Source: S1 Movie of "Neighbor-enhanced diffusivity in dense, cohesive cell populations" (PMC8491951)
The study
The authors film MDA-MB-231 human breast cancer cells crawling on a flat culture dish as freely crawling single cells, pairs, groups of four and confluent populations. They track individual cells and compare their trajectories with a cellular Potts model computer simulation.

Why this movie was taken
It shows the confluent population, with no drug or genetic treatment described. Left panel: greyscale image of the cells; no fluorescent marker is described, and the paper mentions phase-contrast images (4X objective, about 37.5 °C, 5% CO2). Right panel: trajectories of tracked cells on a white background. The meaning of the trajectory colours is not stated. Images were acquired every 2 min; the printed clock runs from 0 to 240 min over 61 frames, so about 4 min per movie frame. Scale bar 200 µm, drawn in the right panel; it is not certain that it also applies to the left panel.

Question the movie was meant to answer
How do individual cells move within a densely packed population, in distance, speed and direction, and how does their motion relate to that of their neighbours?

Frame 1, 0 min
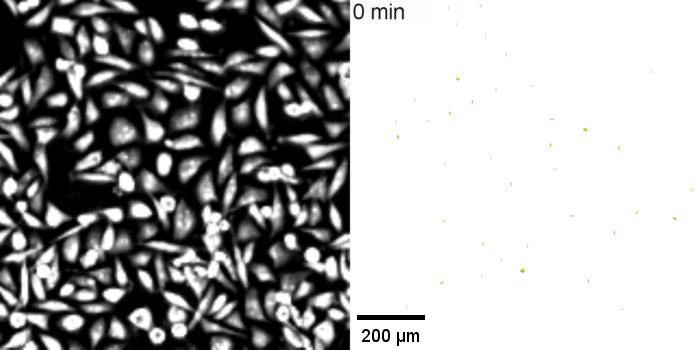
These MDA-MB-231 cells form a crowded layer of individually shaped crawlers rather than a sealed epithelial sheet. The line is known from other work to be mesenchymal-like, with little E-cadherin, so neighbours hold each other weakly. Each cell normally crawls by pushing out an actin-driven lamellipodium, gripping the dish through integrins and retracting its rear by myosin contraction. In a crowd, neighbours can block a protrusion, deflect a cell or open a path for it. The experiment asks whether cells here keep their own headings, stall, or move along with their neighbours.

At the start, many cells are spindle- or wedge-shaped, as expected of polarised crawlers. Their long axes vary, although small groups lie parallel, and no single direction dominates the layer. Cell-free-looking spaces remain, though thin lamellae may lie in them unseen, because contrast here probably follows cell thickness. Broad, dimmer cells are probably well spread. Compact, bright ones are probably rounded for division or weakly attached, and some crowd into clumps where cells may overlap. The tracks are only short specks for a subset of cells, so speed and persistence cannot yet be judged. A static shape shows an axis, but not which end leads.

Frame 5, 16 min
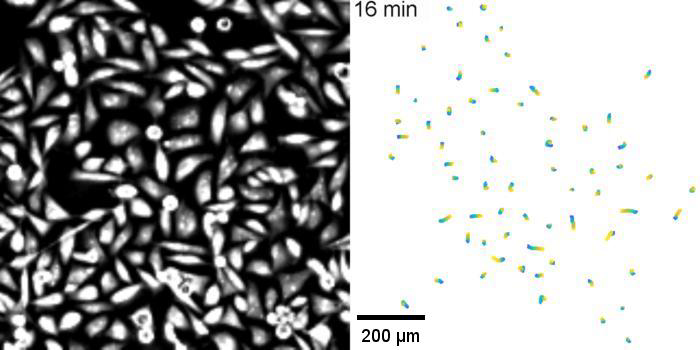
The cells crawl individually and exchange places locally, with no shared drift. After 16 min most tracked cells have moved less than a cell length. Short tracks lie among a few longer, fairly straight ones, and nearby tracks point along different axes, so some cells probably have a free path while others are blocked or weakly polarised. Sixteen minutes is too short to judge persistence.

The crowded clumps loosen: one resolves into short cells lying side by side, and below it others separate into spindles. Weak adhesion would allow this, as each cell regains its own grip on the dish.

Shape also changes for reasons other than crawling. Near the centre, a wedge-shaped cell shrinks into a bright sphere within about 12 min, probably rounding for mitosis as it releases most of its adhesions. Elsewhere, a cell already round at the start becomes two-lobed at 12 min, then lengthens, probably cytokinesis followed by daughters respreading. This supports the earlier reading that some bright cells were dividing.

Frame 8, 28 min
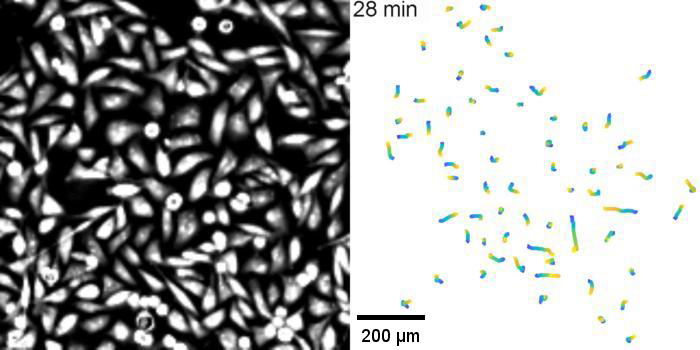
Some cells have kept one heading while others have stayed almost in place, so differences in persistence are emerging within the crowd. Below the centre, a spindle in a small parallel group advances along its long axis until it presses against rounder cells, and a track just below it extends the same way. Such agreement looks local, because other long tracks nearby run crosswise or in the opposite direction. Parallel packing probably steers cells along a shared axis, though chance is possible with so few. The longest crosswise track gains much of its length in one 4-min step among touching cells, so a tracking switch may inflate it.

Crawling is not the only source of movement: bright round cells vanish from above spread cells within 4 min, uncovering spindles, and were probably loosely attached and displaced.

Right of centre, a short spindle rounds up over about 8 min, possibly entering mitosis. The sphere near the centre remains undivided, so its mitosis is unconfirmed.

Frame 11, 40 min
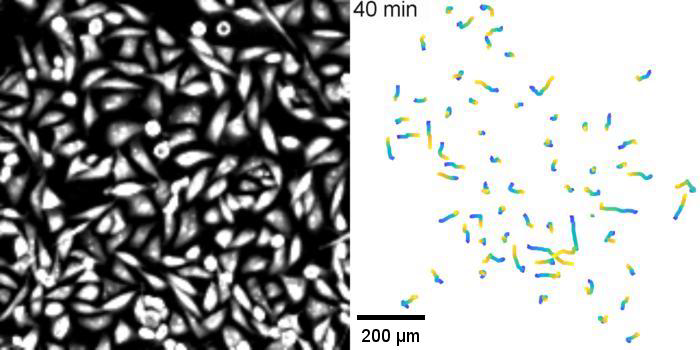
Crowded cells keep changing heading independently, and still no shared drift appears. Below the centre, the long crosswise path bends almost at a right angle and joins others that now converge and cross. A cell blocked by a neighbour could re-form its lamellipodium on a free side, but tracking switches among these touching cells are equally plausible. Elsewhere a cell near the right edge turns sharply, and the long path beside it barely extends, so persistence is repeatedly interrupted while many cells still make little progress.

Division adds another source of displacement. Slightly below and left of centre, a round cell becomes two lobes within 4 min, and the pair then lengthens by 40 min, strongly suggesting cytokinesis followed by daughters re-adhering. Just above it, a spindle shortens and becomes round by 40 min, probably entering mitosis. Near the bottom, a row of round cells gathers into an arc around another body, so clumps can compact as well as loosen.

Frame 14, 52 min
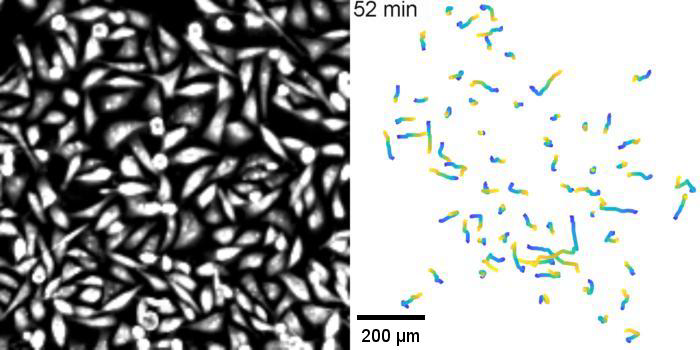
The cells continue to move as separate crawlers: most tracks lengthen little, while a few extend in different directions. Above the centre, a cell that had turned earlier holds its heading and adds roughly 35 µm by the printed bar in 12 min, suggesting that its front stayed stable with space ahead. The converging paths below the centre now extend outward in opposite directions, which is not group motion, although some identities there remain doubtful.

Shape changes are faster than net travel. Right of centre, an arched cell at the edge of a whorl draws in its long side within 4 min, probably by myosin-driven retraction after its grip failed. Just above and to the right, a spindle becomes a sphere between 44 and 48 min, probably entering mitosis. Farther down, near the right edge, a compact cell becomes two-lobed by 48 min, possibly cytokinesis, though overlapping cells could look similar. The sphere near the centre, round since 12 min, lengthens into an oval by 52 min, as a mitotic cell does when its chromosomes separate; the neighbour just below it, round since 40 min, stays a sphere.

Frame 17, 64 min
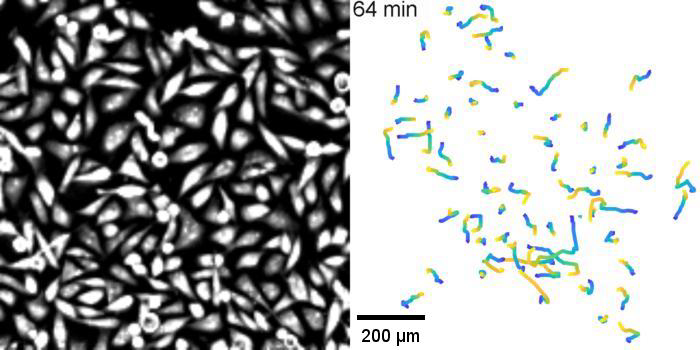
Division is clear near the centre. The cell that rounded up at 12 min, already oval at 52 min, becomes two-lobed by 56 min and forms a bent, elongated pair by 60 min, strongly suggesting cytokinesis after about 44 min as a sphere. Near the top edge, one of two neighbouring spheres also becomes two-lobed at 56 min after some 48 min of rounding. Such long rounding fits mitosis better than a passing loss of grip. The central cell that rounded by 40 min, just below the new pair, remains undivided. Right of centre, by contrast, a spindle draws in its tapered ends between 56 and 60 min and stays a compact oval, probably by myosin contraction.

The population still behaves as weakly coupled single crawlers, with no shared drift. Most tracked cells gain little ground, and the cell above the centre that had held its heading slows, so even a persistent front is not sustained for long here. At lower left, two slender spindles come to form an X, suggesting that one crawls over or under the other, as weak adhesion and poor contact inhibition would allow.

Below the centre, one track gains roughly 80 µm by the bar in 4 min, implausibly fast for crawling; this strengthens the suspicion of identity switches there.

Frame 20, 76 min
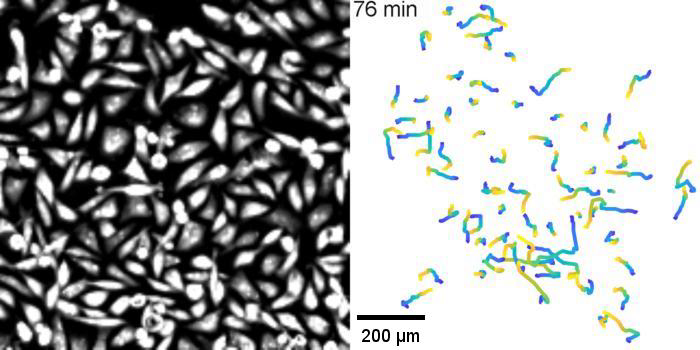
The population still moves as independently stop-starting crawlers. The formerly persistent cell above the centre now barely advances, whereas the tracked cell near the upper right holds its line and adds roughly 25 µm. Near the bottom, a track lengthens quickly to a neighbouring track's position, so another identity switch is possible.

Cells also change how firmly they grip the dish. Right of centre, beside a cell that has stayed round since 48 min, a spindle contracts into a compact block within 4 min and rounds off by 76 min; a neighbouring spindle shortens more gradually into an oval by 76 min. Both are probably dismantling adhesions, for mitosis or after detachment. In contrast, a round cell slightly below and right of the centre becomes oval by 72 min and a short spindle by 76 min, probably re-adhering.

The presumed daughters near the centre draw back from their elongated shape into two compact, touching bodies, so they have divided but not yet respread. The sphere just below them, round since 40 min, remains undivided. At lower left, the X disappears by 76 min, supporting transient overlap.

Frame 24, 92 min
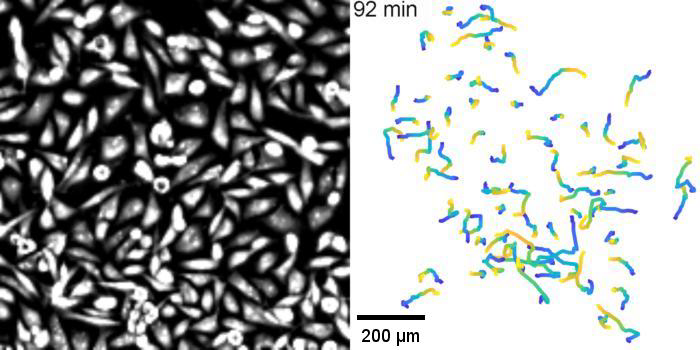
A stretched crawler near the centre loses its hold and snaps into a ball. Its long, thin rear tapers from 84 min while its frayed opposite end still seems anchored. Between 88 and 92 min the spindle disappears, leaving a sphere at the anchored end, probably because myosin tension outlasted the remaining adhesions. The wedge-shaped neighbour above it also shortens, more gradually, into a teardrop.

Just above, the sphere that rounded at 40 min shifts up against the earlier daughters and loses its outline at 80 min. Two separate round lobes stand near its old place at 88 min, and a dumbbell with a thin waist replaces them at 92 min. This most likely is its cytokinesis, again after about 40 min of rounding, although its contact with the other bodies blurs which lobe came from which cell. Above and right of the centre, a spindle shortens and becomes a sphere by 92 min, probably entering mitosis. Another clump, near the bottom, gathers more round bodies.

Tracks still show no shared drift. The stalled cell above the centre resumes and curves, adding roughly 45 µm, consistent with a renewed front.

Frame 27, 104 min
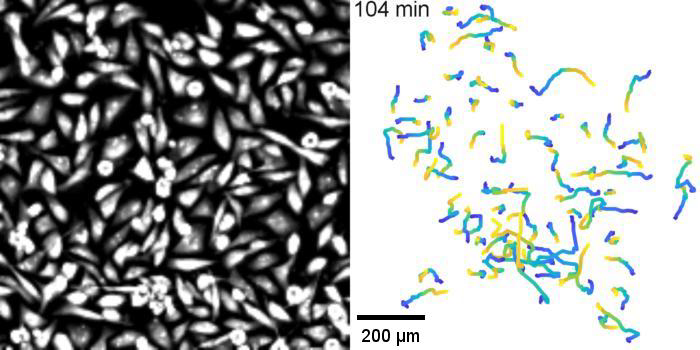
Attachment and crawling keep changing cell by cell, with no shared drift. The cell above the centre bends round its arc and adds roughly 35 µm in 12 min, consistent with a sustained front that steers as it goes, while most tracked cells barely move.

Near the centre, the cell that snapped into a ball stays compact, so its grip has not visibly recovered. Its teardrop neighbour widens into a triangle by 100 min, probably rebuilding a lamellipodium. The dumbbell swings from crosswise to oblique within 4 min, touching the ball, and ends as two compact lobes that stay together. The earlier pair of daughters also lengthened and then became compact, so this behaviour supports cytokinesis; the pivot means both daughters are still poorly attached. In other cells, mitosis weakens adhesion to the substrate while strengthening adhesion to neighbours, including between daughters before they spread [PMC10104879].

Below, bright bodies regroup over spread cells, and the bottom clump tightens into a rosette, probably of loosely held cells. Below and right of the centre, an oval rounds within 4 min, possibly entering mitosis.

A track near the daughters' cluster jumps roughly 60 µm between 100 and 104 min, probably another identity switch.

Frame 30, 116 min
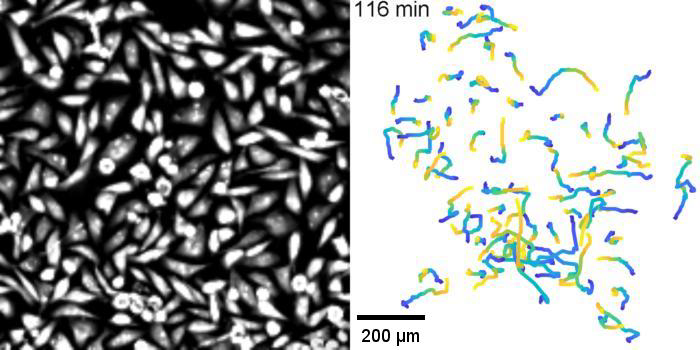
A cell toward the right edge, round since 48 min, becomes two-lobed between 104 and 108 min and leaves two bodies side by side, strongly suggesting cytokinesis after about an hour of rounding. Just right of the centre, a wedge-shaped cell shortens to an oval by 108 min and a sphere by 112 min, possibly entering mitosis. Below it, a slender curved spindle disappears between 112 and 116 min, leaving two short ovals where it lay beside a round cell. It probably recoiled under myosin tension after its ends let go, though division of the round neighbour could contribute.

The triangular cell near the centre draws in its corners and turns compact in the last 4 min, so the spreading I inferred earlier was not sustained. The nearby ball becomes ragged but does not respread. The bottom rosette breaks up by 108 min and re-forms as a row of round bodies, again suggesting weak attachment.

Cells lose and regain grip faster than they travel, and the population still shows no shared drift. The arcing cell above the centre gains only about 20 µm, slower than before. A sudden long extension below and right of the centre is probably another identity switch.

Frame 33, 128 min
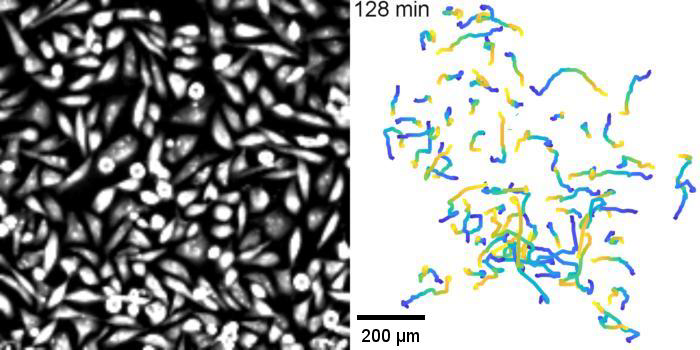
The population is still loosely coupled, and in this interval several cells give up their grip within minutes. Near the centre, the formerly triangular cell is a sphere by 120 min and stays one. Below it, a spindle becomes a sphere in the last 4 min, while farther right a broad, spread cell gives way to one between 120 and 124 min. These cells are probably dismantling adhesions for mitosis or after losing hold, though a loose cell settling on the broad one is possible.

Right of centre, a spindle beside a bright compact cell contracts into an oval by 120 min. By 128 min it tapers again and its neighbour grows two points, suggesting partial re-anchoring. Below, one of the two ovals rounds while the adjacent round cell stays intact, so recoil looks likelier than division there. The bottom row regroups again.

The arcing cell adds about 30 µm, whereas a track near the upper left extends the opposite way and the upper-right mover slows and turns aside: no shared drift.

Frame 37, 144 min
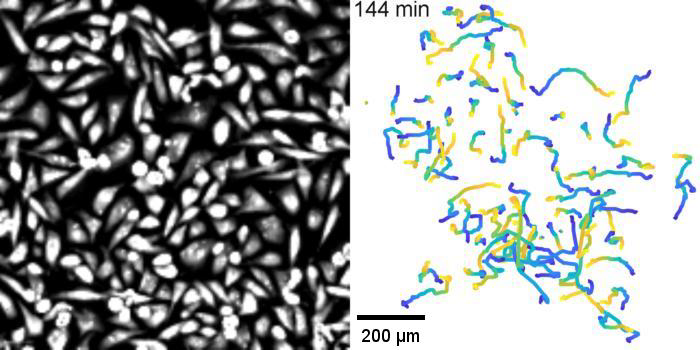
Several round cells divide in this interval, which supports mitosis for many of the persistent spheres. Left of the centre, a sphere beside a broad spread cell, round for about an hour, stays round through 132 min and becomes two-lobed by 136 min; a neighbouring spindle contracts against the pair, blurring the outcome. Above the centre, a sphere that had stayed round since 92 min lengthens by 132 min, turns multi-lobed by 136 min and forms a bent chain by 140 min. At lower right, another sphere splits into two lobes by 136 min, and these draw out into a sinuous, bridged pair by 140 min. The irregular outlines fit cortical blebbing as daughters elongate before they re-adhere.

Not every pair is a division: at lower left of centre, two bright, touching ovals replace dimmer spread cells between 136 and 140 min with no sphere stage, so neighbouring cells may simply have contracted.

Crawling stays uncoordinated. The arcing cell adds only about 20–25 µm, and the upper-right mover resumes on a new heading. At lower right, a sudden straight link between tracks probably marks another identity switch.

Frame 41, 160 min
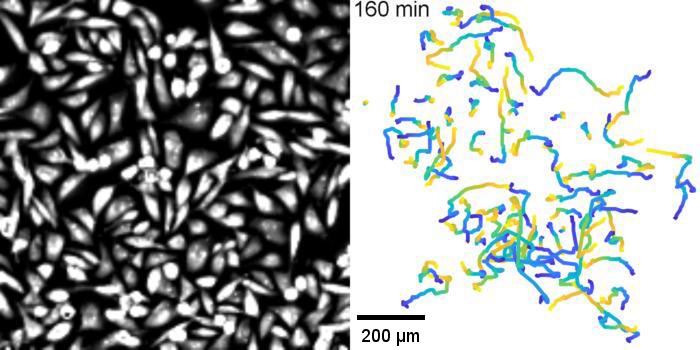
Two more spheres divide at nearly the same time. Near the centre, the formerly triangular cell, round since 120 min, becomes two-lobed by 156 min and two separate bodies by 160 min. Right of centre, a sphere that appeared at 124 min persists through 152 min and becomes two touching round bodies by 156 min; a third body is beside them at 160 min. Both split after 30–40 min of rounding, strongly suggesting cytokinesis. Above the centre, the bent chain shortens into two compact touching bodies, so these presumed daughters have not yet respread.

Neighbouring cells polarise along a shared axis in one patch while still moving separately. Below and right of the centre, several ovals and wedges lengthen into near-parallel spindles over 16 min, perhaps because close packing leaves each cell room to extend mainly alongside its neighbours. The arcing cell gains about 30 µm rightward, whereas the upper-right mover goes about 35 µm down and to the left and a track at the top extends downward: alignment has not become shared drift. A straight jump of about 65 µm at the right edge within 4 min is probably another identity switch.

The lower-left ovals briefly taper, then swing apart between 152 and 156 min, and one rounds, supporting contraction with weak grip.

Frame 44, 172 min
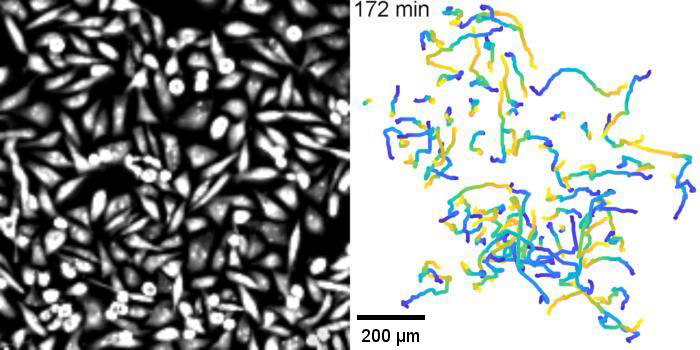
Weakly gripped cells contract and re-anchor faster than they crawl, and the layer still shows no shared drift. At lower left of the centre, a spindle with a long thin process shifts its body toward that process's far end, fastest in the first 4 min, then shortens into an oval. The process probably stayed anchored while the rear let go, so myosin tension hauled the body forward.

Just right of the central clump, another spindle becomes a sphere by 164 min but tapers again by 168 min. That is too brief for mitosis, so fast rounding alone is weak evidence of division here. Above the centre, the presumed daughters from the chain remain two stacked lobes, and the cell beside them rounds into a sphere by 164 min and stays round, possibly entering mitosis.

In the central clump, the two bodies left by the split at 156 min elongate and join into an arch by 164 min, which closes with a loose neighbour into a ring and then an elongated loop. Earlier daughters also drew out and bent, so the arch is probably a bridged pair. The arcing cell adds about 20 µm as it turns upward, and the downward-moving one gains a similar distance. At right, a track runs onto its neighbour's path, so identities there are doubtful.

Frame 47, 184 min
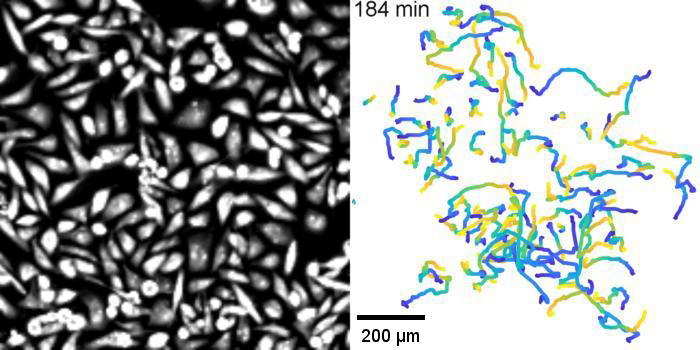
Loss of grip again outpaces crawling. Just right of and below the centre, one of three parallel spindles disappears between 172 and 176 min, leaving a sphere near its upper end. Myosin tension probably outlasted its other adhesions. By 180 min a second sphere lies beside the first, while the uppermost spindle thins to a ragged body with a fine process. That spindle may have recoiled too, although division of the first sphere or arrival of a loose cell could also explain the second. The lost spindle shows that shared alignment does not stabilise grip.

Nearer the right edge, a long spindle holds its length until 180 min, then draws in its upper end while the lower stays put, suggesting one-sided release.

The central loop opens into an arch by 176 min, then gives way to an irregular cluster of small bodies, probably poorly attached daughters among other loose cells, though blebbing or fragmentation of a dying cell is possible. The lower-left clump forms an elongated loop.

Most tracks barely lengthen, including the downward-moving one, and no shared drift appears.

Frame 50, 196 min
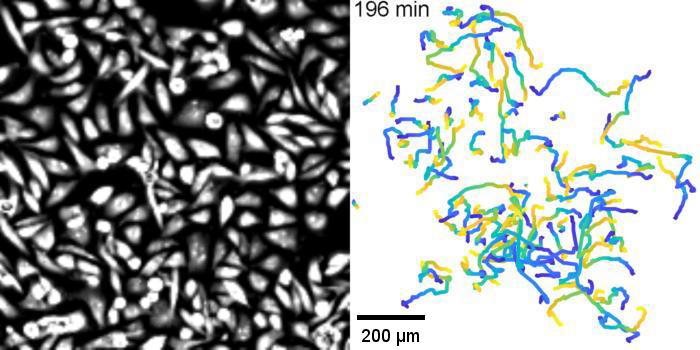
Several cells regain their grip in this interval, while the layer still shows no shared drift. Just right of and below the centre, one of the two recent spheres loses its round outline by 188 min, and a bent spindle replaces it and the adjoining ragged body by 192 min. The cell probably re-adhered after recoil, which makes mitosis less likely here, although respreading daughters remain possible. The second sphere stays compact.

The central cluster also clears: small bodies give way to spindles radiating around a dark-centred body, and the cell below draws out into a long, thin spindle by 196 min. Loose cells may have re-anchored, or moved off spindles beneath them; the dark-centred body could be a dying cell.

Grip is lost elsewhere. Toward the right edge, the one-sidedly retracting spindle becomes a short oval by 188 min. Above and right of the centre, an oval rounds into a sphere between 188 and 192 min, possibly entering mitosis. Most tracks barely lengthen.

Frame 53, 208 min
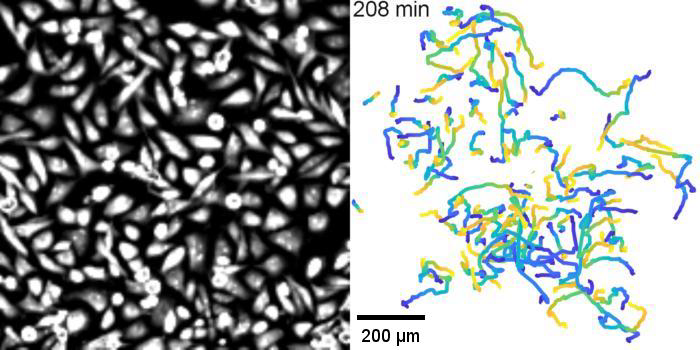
Grip loss again dominates, and re-adhesion near the centre proves brief. Just below the centre, the newly extended long spindle shortens into a thick wedge by 200 min and is gone by 208 min, leaving a sphere near its former lower end. Myosin tension probably outlasted its new adhesions, though another cell may have moved in. To its right, the bent "spindle" separates by 208 min into a sphere and a straight spindle, so it was probably two touching cells and my reading of one re-adhered cell looks wrong.

Farther right, a pointed oval becomes a sphere within 4 min, and lower down a spindle does the same; both stay round through 208 min. With the sphere above and right of the centre, round since 192 min, they may be mitotic, but none has divided. Directly above the centre, by contrast, the sphere that rounded by 164 min lengthens into an oval at 200 min and forms a chain of lobes at 204 min. After about 40 min of rounding, this is probably cytokinesis.

Most tracks barely lengthen, with no shared drift.

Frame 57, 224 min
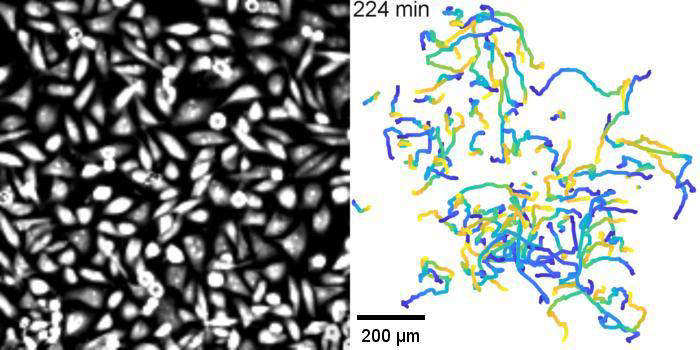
Several contracted cells regain shape while others draw in, so round and spread states keep interchanging without group motion. The three spheres right of the centre that I flagged as possibly mitotic all stay round and undivided through 224 min, one for over 30 min. A smaller neighbour beside that long-lived sphere, round at 208 min, becomes an oval by 216 min and a teardrop by 224 min, probably re-adhering, so its rounding was too brief for mitosis.

Just above, an upright spindle contracts into an oval between 212 and 216 min, fast enough for myosin-driven recoil. Toward the right edge, a touching group separates into one round cell and a short spindle, fitting re-attachment or, less surely, a daughter respreading.

Near the centre, two rounded cells lengthen alongside a shortening spindle, suggesting local packing shapes their axis. The chain above the centre bends and branches at 212–216 min, then shortens by 224 min. Earlier presumed daughters behaved the same way, so I read it as a blebbing pair that has not re-adhered, though a dying cell is not excluded.

Most tracks barely lengthen; one at the bottom and one right of centre each gain roughly 40 µm downward, too few to show shared drift.

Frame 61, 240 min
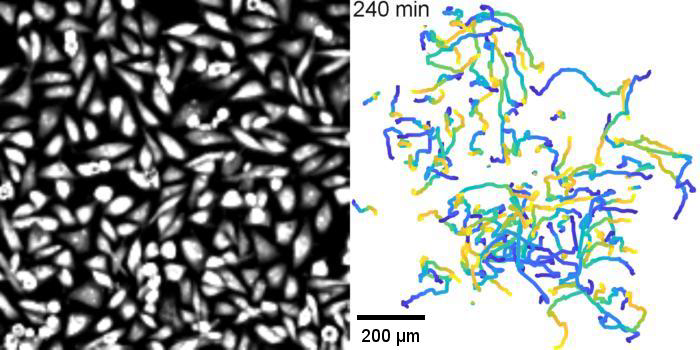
Two spheres right of the centre now probably divide, which strengthens mitosis as the reason some cells stay round. The one above and right of the centre, round since 192 min, becomes two-lobed by 228 min after about 36 min of rounding. It then draws out into a long strand by 232 min and ends at 240 min as two round bodies joined by a thin, beaded bridge, which fits daughters moving apart while still connected, although fragments of a dying cell are not excluded. Farther down, the sphere round since 200 min elongates by 236 min and splits by 240 min, one body resting on the spread cell below. The third flagged sphere flattens against its neighbour without a visible split.

Grip still changes hands between neighbours. Just above the second division, a round cell stretches into a spindle between 232 and 240 min, while an adjacent spindle disappears and a compact body remains, probably re-adhesion beside recoil.

Most tracks barely lengthen. After 240 min they still point in many directions, consistent with interrupted individual crawling rather than collective flow, though tracking switches inflate some paths.

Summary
These MDA-MB-231 cells behaved as a crowd of weakly coupled crawlers rather than a cohesive sheet. Known biology supplies the mechanism: each cell pushes out a lamellipodium, grips the dish through integrins and retracts its rear with myosin, while the line lacks the classical cadherins that would bind neighbours [PMC2656544]. From 0 to 16 min, nearby cells moved along different axes and clumps loosened. One tracked cell above the centre held a heading from about 24 to 60 min, stalled around 64–76 min and then followed a long arc to about 160 min, while most neighbours made little progress. A patch of cells became parallel by 160 min without moving as a group.

Shape changed faster than position. Spindles collapsed into balls within a few minutes (88–92, 172–176 min), probably because myosin tension outlasted adhesion, and some rounded cells soon tapered again. Other spheres lasted and then became two-lobed, probably dividing (28–32, 52–56, 80–92, 104–108, 132–136, 152–156, 200–204, 224–228, 236–240 min). Their presumed daughters often drew out into bent, bridged pairs, and several pairs became compact again before respreading.

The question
The movie answers much of it. Directions are individual: across all segmented cells the average displacement is close to zero, headings in each 4-min step are no more aligned than chance, and 20-min displacements of cells one to two spacings apart show no detectable correlation (0.04 ± 0.02). Motion is uneven and interrupted: among cells followed for at least 40 min, the median net gain over 40 min is about 30 µm by the printed bar, roughly 0.6 of the path travelled. Shared axes at 28 and 160 min suggest steering by packing, but they did not become shared motion.

Absolute speeds are less secure. The two panels show the same field at nearly the same scale, so the bar should apply to the cells, yet it makes round cells about 40 µm wide, against roughly 20–25 µm for compact cells in the authors' single-cell movie. Distances may therefore be overstated up to twofold. Identity switches also inflate some displayed paths, especially below the centre. Differences in scale and imaging prevent a firm comparison with the single cells, so crowding's effect is not isolated.

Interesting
1. Eleven spheres that could be followed from rounding to a two-lobed shape took about 30–65 min, most near 40 min. Cells that rounded and tapered again did so sooner (164–168, 208–220 min), so duration separates probable mitosis from lost grip better than shape does. The ball formed at 92 min is an exception, staying compact for about 40 min without splitting. I am confident of the timing, less so of every division. Use an H2B marker to test it.

2. Spindles snap into balls (88–92, 172–176 min), which suggests that grip may limit travel here. I am confident of the shape changes, less so of the mechanism. Label paxillin and myosin, inhibit myosin or ROCK, and vary fibronectin coating.

3. Some chains and arches arise from dividing spheres (132–160, 156–176, 204–240 min), probably daughters still bridged and poorly attached; mitotic cells elsewhere adhere weakly to matrix but more strongly to neighbours [PMC10104879]. The rosettes and loops near the bottom (92–128, 172–184 min) could instead be loose or dying cells. Label midbodies, combine H2B imaging with annexin V, then wash gently to test attachment.

